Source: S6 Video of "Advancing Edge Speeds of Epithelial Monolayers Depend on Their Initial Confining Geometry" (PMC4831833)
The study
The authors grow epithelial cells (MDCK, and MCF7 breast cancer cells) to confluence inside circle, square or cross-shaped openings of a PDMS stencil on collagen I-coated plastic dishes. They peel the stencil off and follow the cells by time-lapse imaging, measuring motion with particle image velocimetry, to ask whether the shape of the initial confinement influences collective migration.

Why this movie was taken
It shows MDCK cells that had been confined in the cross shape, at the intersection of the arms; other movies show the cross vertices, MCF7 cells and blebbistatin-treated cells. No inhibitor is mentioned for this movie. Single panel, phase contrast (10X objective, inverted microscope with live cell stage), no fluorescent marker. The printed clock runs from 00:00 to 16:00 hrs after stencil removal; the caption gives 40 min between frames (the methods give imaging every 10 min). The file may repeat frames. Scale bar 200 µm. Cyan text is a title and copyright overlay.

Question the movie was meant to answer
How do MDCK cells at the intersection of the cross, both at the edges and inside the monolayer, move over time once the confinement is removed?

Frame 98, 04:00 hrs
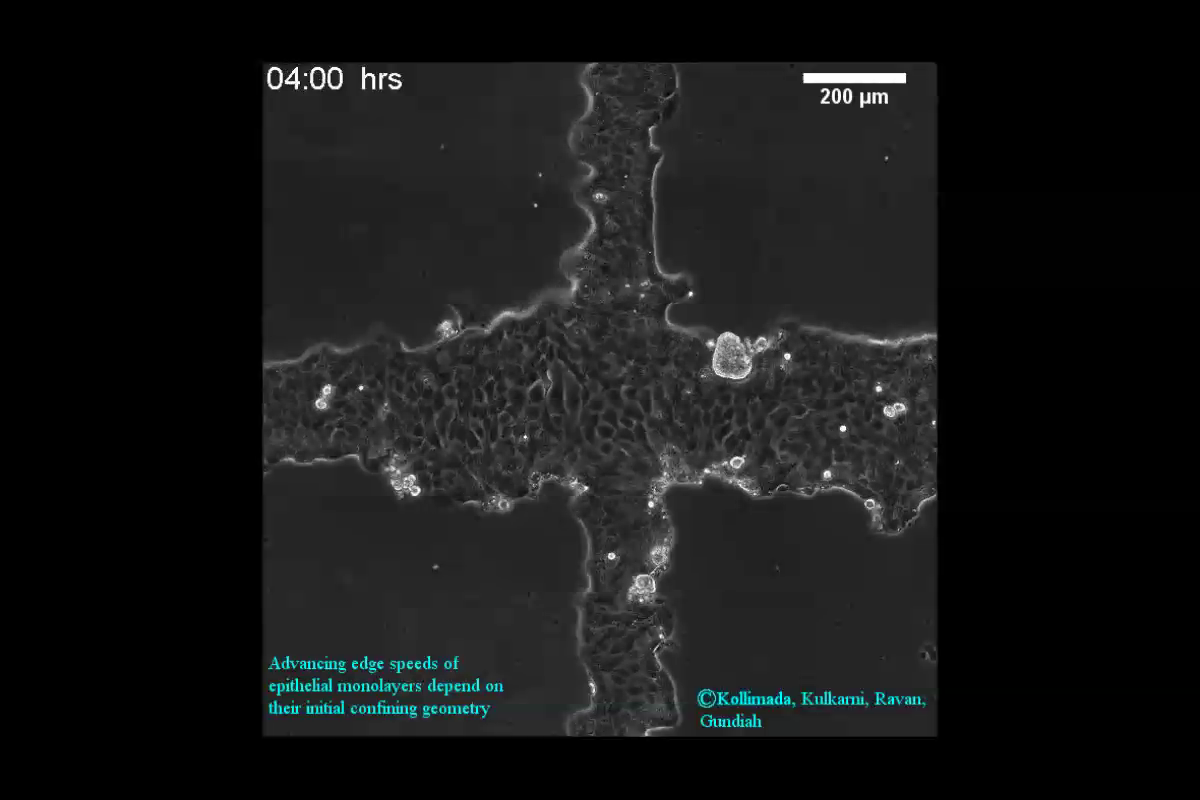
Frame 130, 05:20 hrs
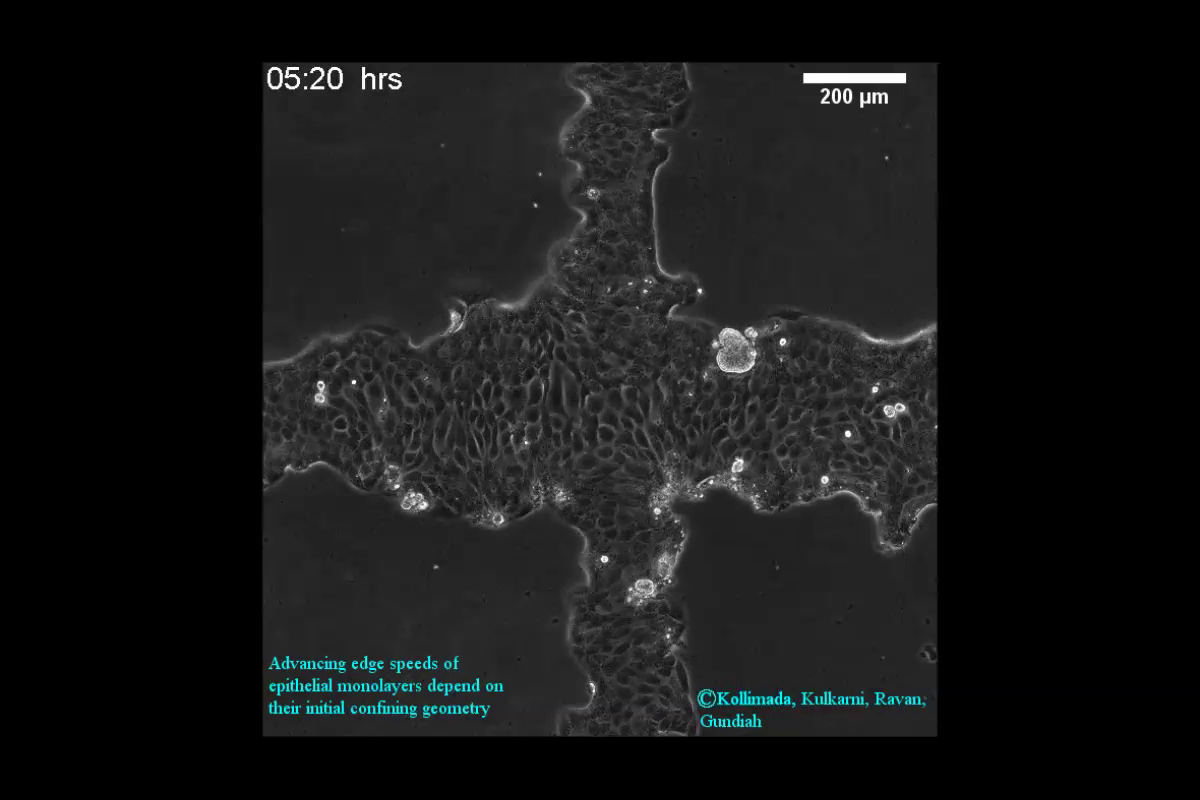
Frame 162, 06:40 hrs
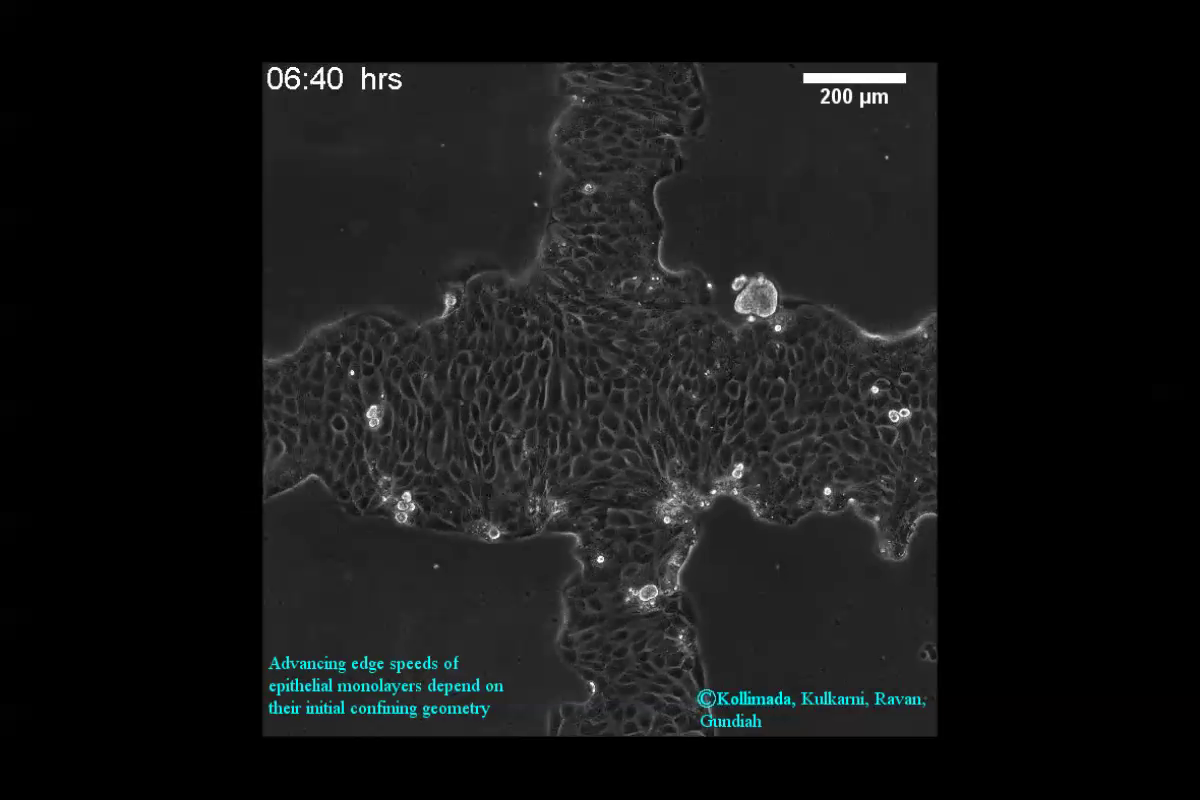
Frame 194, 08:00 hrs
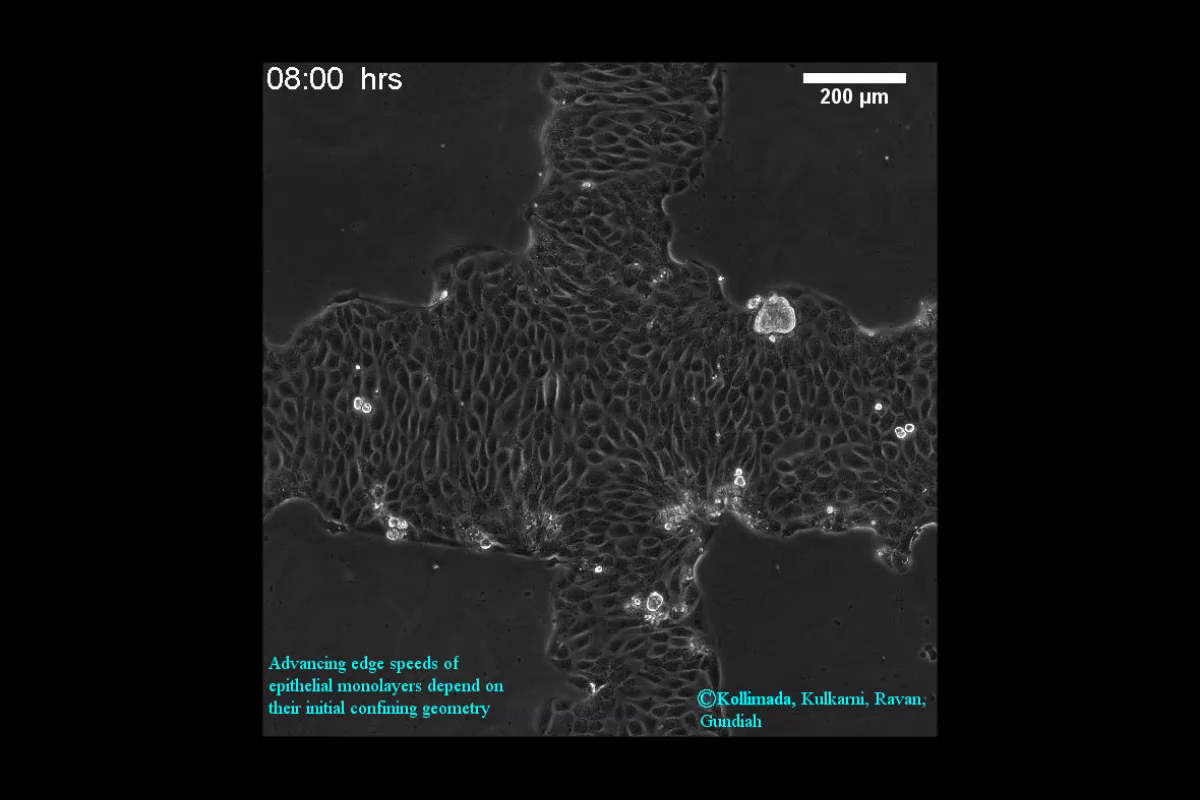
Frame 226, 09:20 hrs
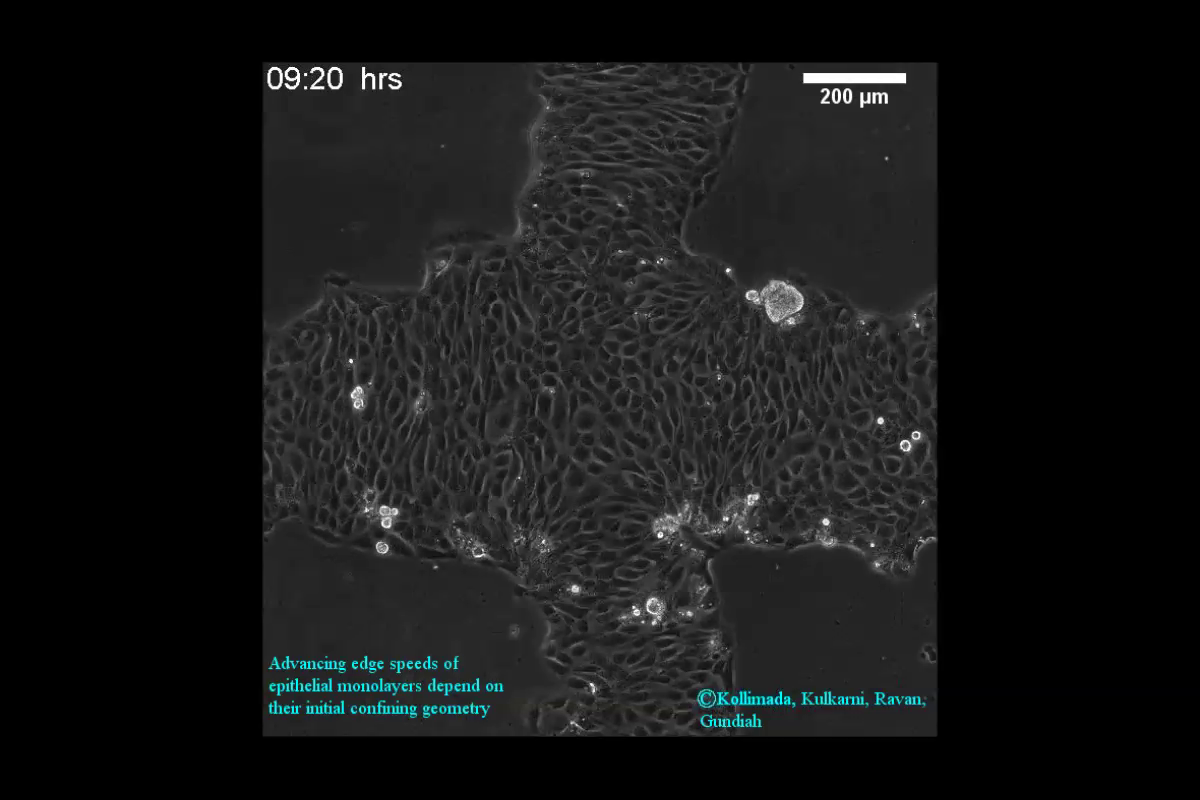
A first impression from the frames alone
The cross imposes a negative (net about -1) orientational defect on the epithelium, and the disordered, cell-losing centre may be its core. The frames show cells lying across each arm, toward its free margins, and pointing obliquely toward the corners, while many central cells stay rounder (09:20, 15:20, 16:00). If that map is followed once around the centre, the cell axis turns by a full turn in the opposite sense to the path. A sheet with edge-normal alignment on a cross would then need a net charge of about -1, perhaps as two -1/2 defects. Other MDCK work links extrusion to +1/2 defects, so bright or granular bodies appearing in this central region (08:40, 12:40, 13:20-16:00) would be unexpected if they cluster at negative defects. The winding is my inference from orientation read by eye, and co-location with cell loss is not quantified.

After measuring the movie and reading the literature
One cross-shaped cell sheet briefly twists backwards
In one sheet of kidney cells released from a cross-shaped mould, cells turned to lie across each arm, and for a few hours the cell direction around the crossing turned backwards by half to one full turn; lost cells were not found preferentially at the pattern's faults.

The needed test, a second MDCK cross or an MDCK circle, cannot be run: S7 is the same dish, S9 a single drug-treated arm, and the MCF7 cross and circle are too weakly ordered for the method. What follows is one sheet.

Released cells elongate toward the margins they move to. For the first four hours there is no cross-arm pattern. By 8-10.7 hours cells in the left and right arms stand near vertical and those in the upper and lower arms near horizontal. The claim that they point obliquely to the corners holds clearly at only one of four corners.

Around the crossing the cell axis does turn backwards for a time. At 6-8 hours, 43 of 69 loops of the middle size give -1 and 24 give -1/2; with smaller loops only 57 of 161 give -1, and with the largest 1 of 11. Loops well inside the tissue margin give -1 to -1.5 in 48 of 48 at 6.7-8.7 hours, but none of 30 is negative at 16 hours. From 8.7 hours on, 128 of 612 middle-sized loops give -1 and 306 give -1/2. So -1 is a passing state, not a fixed pattern. Synthetic textures show that the method can read charge at this order.

The arm control is mixed. The left arm is neutral (28 of 33 loops zero), but 16 of 21 loops in the right arm are negative as well. A full -1 is still mainly a junction feature: 57 of 161 against 1 of 21 and 2 of 33.

The likely cause, inferred and not tested, is geometry: edge-normal arms joined through concave corners require -1. The paper already states that cells align along migration and that rotations appear at the intersection by 8 hours; such flow may dissolve the pattern. No figure opened maps orientation.

The cell-loss idea fails here. Neither 16 hand-picked nor 49 uncurated bright bodies lay nearer to defects than random positions (8 of 49 within 40 pixels of a -1/2, 6.1 expected). They arose in better-ordered tissue, and the hand-picked ones nearer the junction, than chance; few events, debris and 40-minute sampling make these hints only.

In the literature, four-lobed domains have been calculated with +1/2 defects at the tips and -1 defects shown, and likened to Saw et al.'s star-shaped cell geometry; a later paper reports that Saw et al. saw a weaker link of extrusion with -1/2 defects too. Saw et al. could not be opened. What remains new is small: a charge followed over time in one spreading cross.

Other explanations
1. Ordinary defect content of a partly ordered sheet, not set by the cross: about 0.2. For: one dish; E-arm loops negative in 16 of 21 at 6-8 h; values drift. Against: W-arm loops zero in 28 of 33; -1 mostly confined to the junction; same sign over four consecutive images.
2. Image artefact from debris, halos or compression: about 0.1. For: several +1/2 points sit on corner debris, images at about 10.7-14 h are blocky, and E-arm and corner loops pass near debris. Against: masking, exact recovery of synthetic charges, sharper images at 6-8 h.
3. Cell loss gathers at the negative core: about 0.03. For: curated events are nearer the junction than random (145 vs about 197 px, P 0.002-0.008; 147 vs 197 without the duplicate). Against: no closeness to -1/2 defects in 16 curated or 49 uncurated events, and higher order beforehand. The central bias may reflect older tissue, debris or selection by eye.

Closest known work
Nearest opened: PMC8767198, a calculation of cell alignment in four-lobed domains: +1/2 defects end near the lobe tips, -1 defects appear in its figure legend, and it likens the result to the star-shaped cell geometry of Saw et al. Same: four arms setting where defects lie. Different: theory for confined spindle-shaped cells with no experiment of its own. PMC10112887 (opened): says Saw et al. found extrusion strongly correlated with a subset of +1/2 and more weakly with -1/2 defects; its own model shows both. So loss at negative defects would not be unexpected, and here it is not seen. PMC5439518 (Saw et al. 2017): tried, not openable. PMC10372565: abstract only, fibroblasts on ridges imposing +1 and -1. PMC4831833: the source, alignment and vortices. Left as new: a charge measured over time in one released, spreading MDCK cross.

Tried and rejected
A tissue mask that filled the field and a winding check with the defect on a grid point were wrong and were replaced in a check. MCF7 cross and circle as controls: order too low. Automatic detection gave 87 bright candidates, many of them edge halos, moving debris or cell borders; 16 were kept by eye, with one possible duplicate dropped in a check. Co-location of loss with either defect sign: rejected in curated and uncurated sets. A clean arm control: the W arm passed, the E arm did not.

